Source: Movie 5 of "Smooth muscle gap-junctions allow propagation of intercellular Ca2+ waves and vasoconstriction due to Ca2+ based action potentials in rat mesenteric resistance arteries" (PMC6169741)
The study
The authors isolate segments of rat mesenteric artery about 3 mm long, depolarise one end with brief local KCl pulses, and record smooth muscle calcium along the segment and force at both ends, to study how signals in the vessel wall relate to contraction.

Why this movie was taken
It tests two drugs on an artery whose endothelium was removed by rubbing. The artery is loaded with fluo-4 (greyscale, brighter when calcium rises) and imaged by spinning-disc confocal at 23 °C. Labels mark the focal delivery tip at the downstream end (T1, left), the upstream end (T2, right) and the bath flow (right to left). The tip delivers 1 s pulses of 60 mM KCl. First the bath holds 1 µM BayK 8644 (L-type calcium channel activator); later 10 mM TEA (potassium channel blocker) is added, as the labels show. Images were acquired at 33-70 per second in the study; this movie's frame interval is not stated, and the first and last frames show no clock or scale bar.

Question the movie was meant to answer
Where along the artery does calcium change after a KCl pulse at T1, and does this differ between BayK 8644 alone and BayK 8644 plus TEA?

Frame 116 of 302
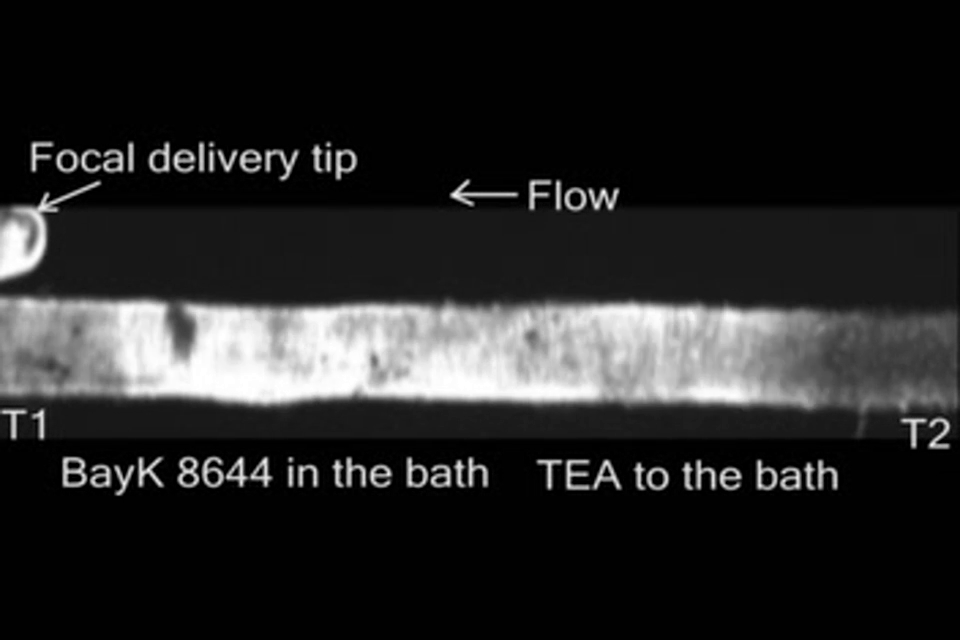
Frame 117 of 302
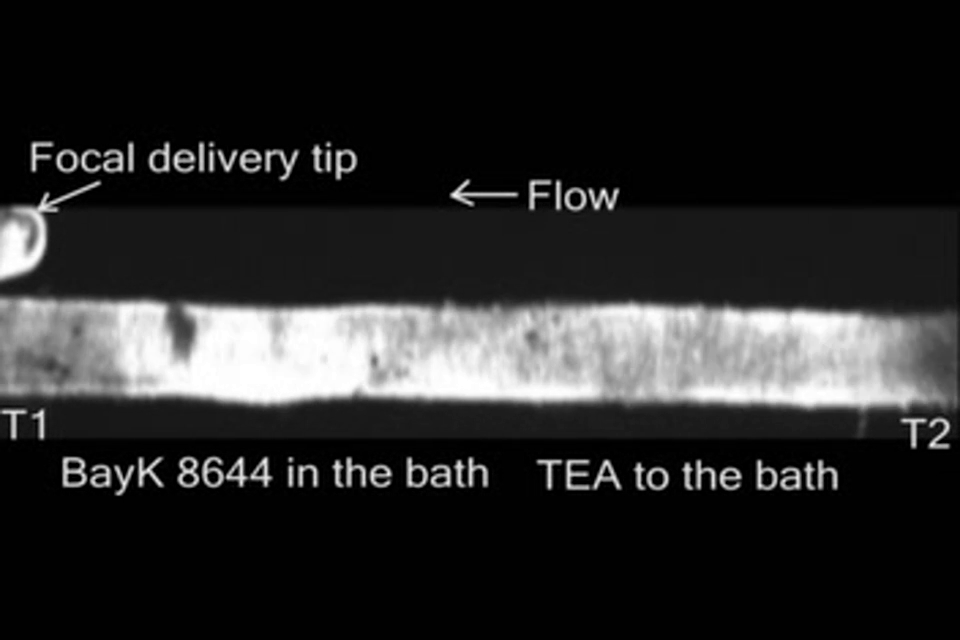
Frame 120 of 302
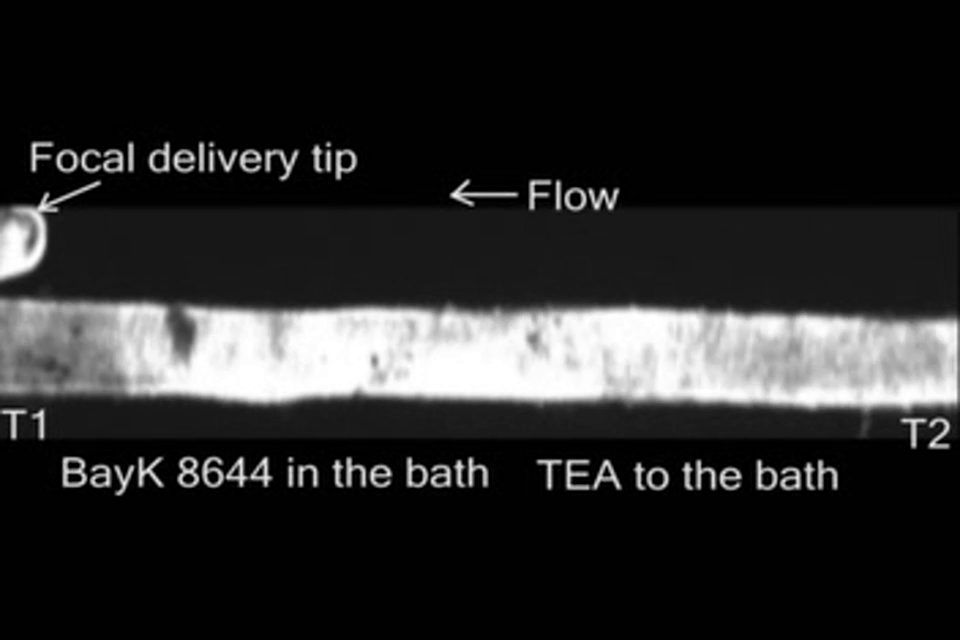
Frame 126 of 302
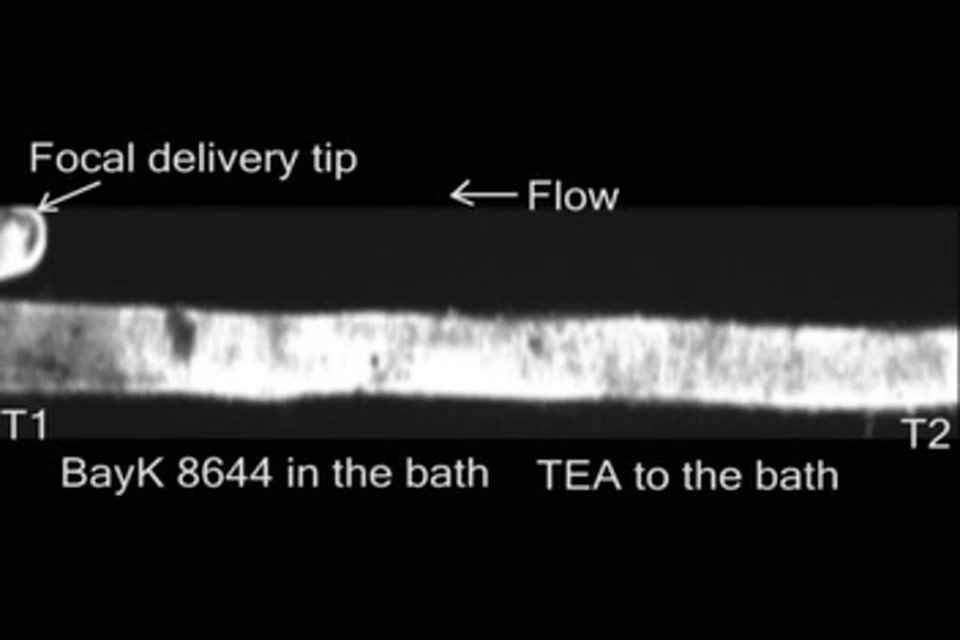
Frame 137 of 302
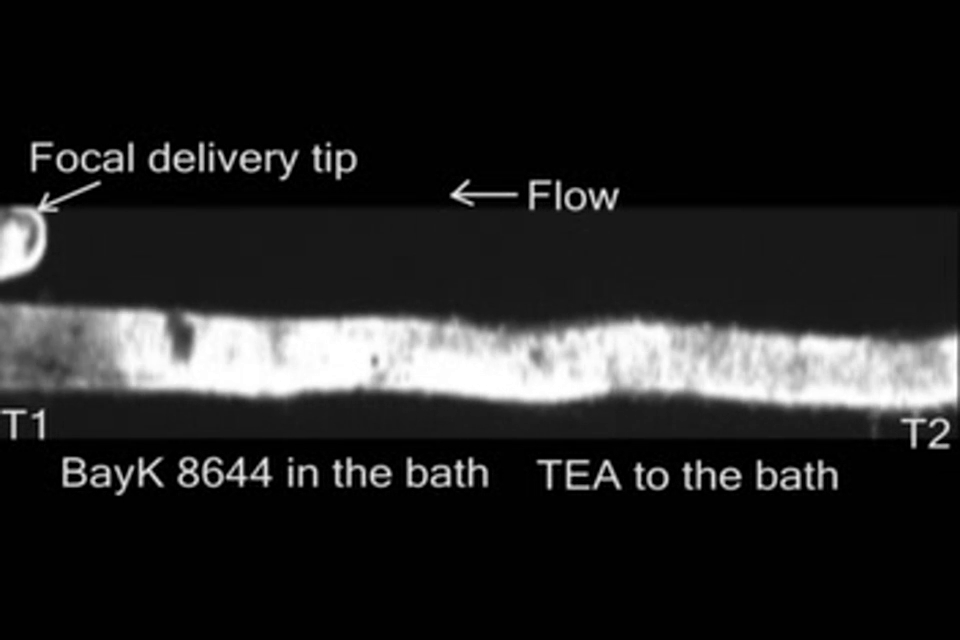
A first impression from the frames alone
After one KCl pulse at T1, a third calcium wave starts from the opposite end and runs back from T2 to T1. Seen: the second wave reaches T2 at about frame 122. Fluo-4 there dims, then rises again at 127-128, and the rise moves to T1, arriving at 138-139. The KCl label has been gone since before 114 and flow runs from T2 to T1, so KCl from the tip cannot directly start a wave at T2. Inference: upstream muscle, with L-type channels primed and potassium current blocked, may have become a temporary pacemaker. The wave could also be an echo: muscle beyond the visible T2 end, or a slower strand around the wall, may have re-excited recovered cells. Background notes say another artery of the study made T2-to-T1 waves without KCl in the same drugs, which favours self-firing but does not prove it here.

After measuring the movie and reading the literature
Returning calcium wave confirmed, but authors already reported it
After one brief potassium pulse at one end of a drug-treated artery, two calcium waves run away from the pulse and a third comes back from the far end; this single event is real, and the authors describe it themselves.

What triggered the return wave cannot be decided here: that needs membrane potential at T2, a cut beyond T2, or many pulses, and none is available. What can be shown is one event in one artery, and the authors already report it.

The artery lacks endothelium and is bathed in BayK 8644, then also TEA. One KCl pulse at T1 sets off two waves toward T2, followed by a third from T2 to T1. With a mask that follows the contracting wall, wave 1 runs from frame 111 to 118, wave 2 from 115 to 122, and wave 3 from 128 at the right edge to 139 at the left, in order along the vessel (r=-0.99). Its step passes three standard deviations in 30 of 32 columns. The five-frame flicker is simultaneous and cannot imitate it. Whether it begins just inside or just outside the view is open.

The third wave is slower overall, but not evenly. Near T2 it keeps pace with the outward waves; near T1 it is slower. This contradicts my earlier suggestion that unrecovered muscle at T2 slowed it. Timing in whole frames is too coarse to say more.

KCl is a poor direct cause: its label ends at frame 112, flow opposes it, and KCl without these drugs stays near T1 in Movie 3. I favour self-firing near T2, at about 70%. Three of three waves in Movie 6 run T2 to T1 without KCl, and Movie 7 shows a burst whose start moves. The paper reports spontaneous waves from any point, in denuded arteries too, and plots spike bursts. Against this, the return starts six frames after wave 2 arrived and is not repeated, as an echo would also do. In Movie 4, 0 of 2 pulses gave a return, but that is a branched, intact preparation. Movie 6 also has intact endothelium and an unidentified object at T2.

The source states the event outright. The Movie 5 legend says two waves ran T1 to T2, 'followed by single Ca2+ wave initiated in the upstream end T2'; the Fig. 5 legend repeats it. The Results list Movie 5 among spontaneous waves, and the Discussion stresses spread either way. I viewed Figures 1 to 7. The nearest other paper opened, PMC4978975, covers depolarisation-driven waves without a return in the passages read. What is left is the column-by-column timing and an untested echo idea, so the score is low.

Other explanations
Echo or re-entry at T2, about 24%. For: delay of 6 frames, single event, start at the visible end. Against: 0 of 2 KCl pulses in mmc5 returned, but that is a branched arcade with endothelium, so weak evidence; no slow strand was seen, though I did not map the circumference.
Stretch-triggered firing at T2 as the wall contracts, about 5%. For: the wall is moving by then. Against: nothing tests it; unexcluded.
KCl carried to T2, under 1%: label ended at 112, flow opposes it, and a longer KCl pulse without these drugs stays near T1 (mmc4; Fig. 2).
Image artefact, under 1%: ordered onset over 32 columns, r=-0.99, against simultaneous flicker.

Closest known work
PMC6169741 (source; passages opened): the same event in the same movie, stated outright. Left over: its timing column by column, and the untested trigger.
PMC4978975 (passages opened): ultrafast calcium waves driven by spreading depolarisation in vascular smooth muscle; same general mechanism, no return wave in the passages read.
PMC550671 (passages opened): simulated retrograde repolarisation; different phenomenon.
PMC7418934, PMC10956675 (not opened; abstract openings only): depolarising spikes in rat small arteries when nitric oxide is low; direction of spread not seen there.

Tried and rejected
Fixed row band: T2 brightness confounded as the contracting wall left the band; replaced by a vessel-following mask. Slowing from incomplete recovery at T2: contradicted by speed by thirds. Fig. 5 panel interval (700 ms) as a clock: did not agree with the stated speed, so no mm/s. Echo searches in smooth muscle: no closer case. A check failed on a missing module.

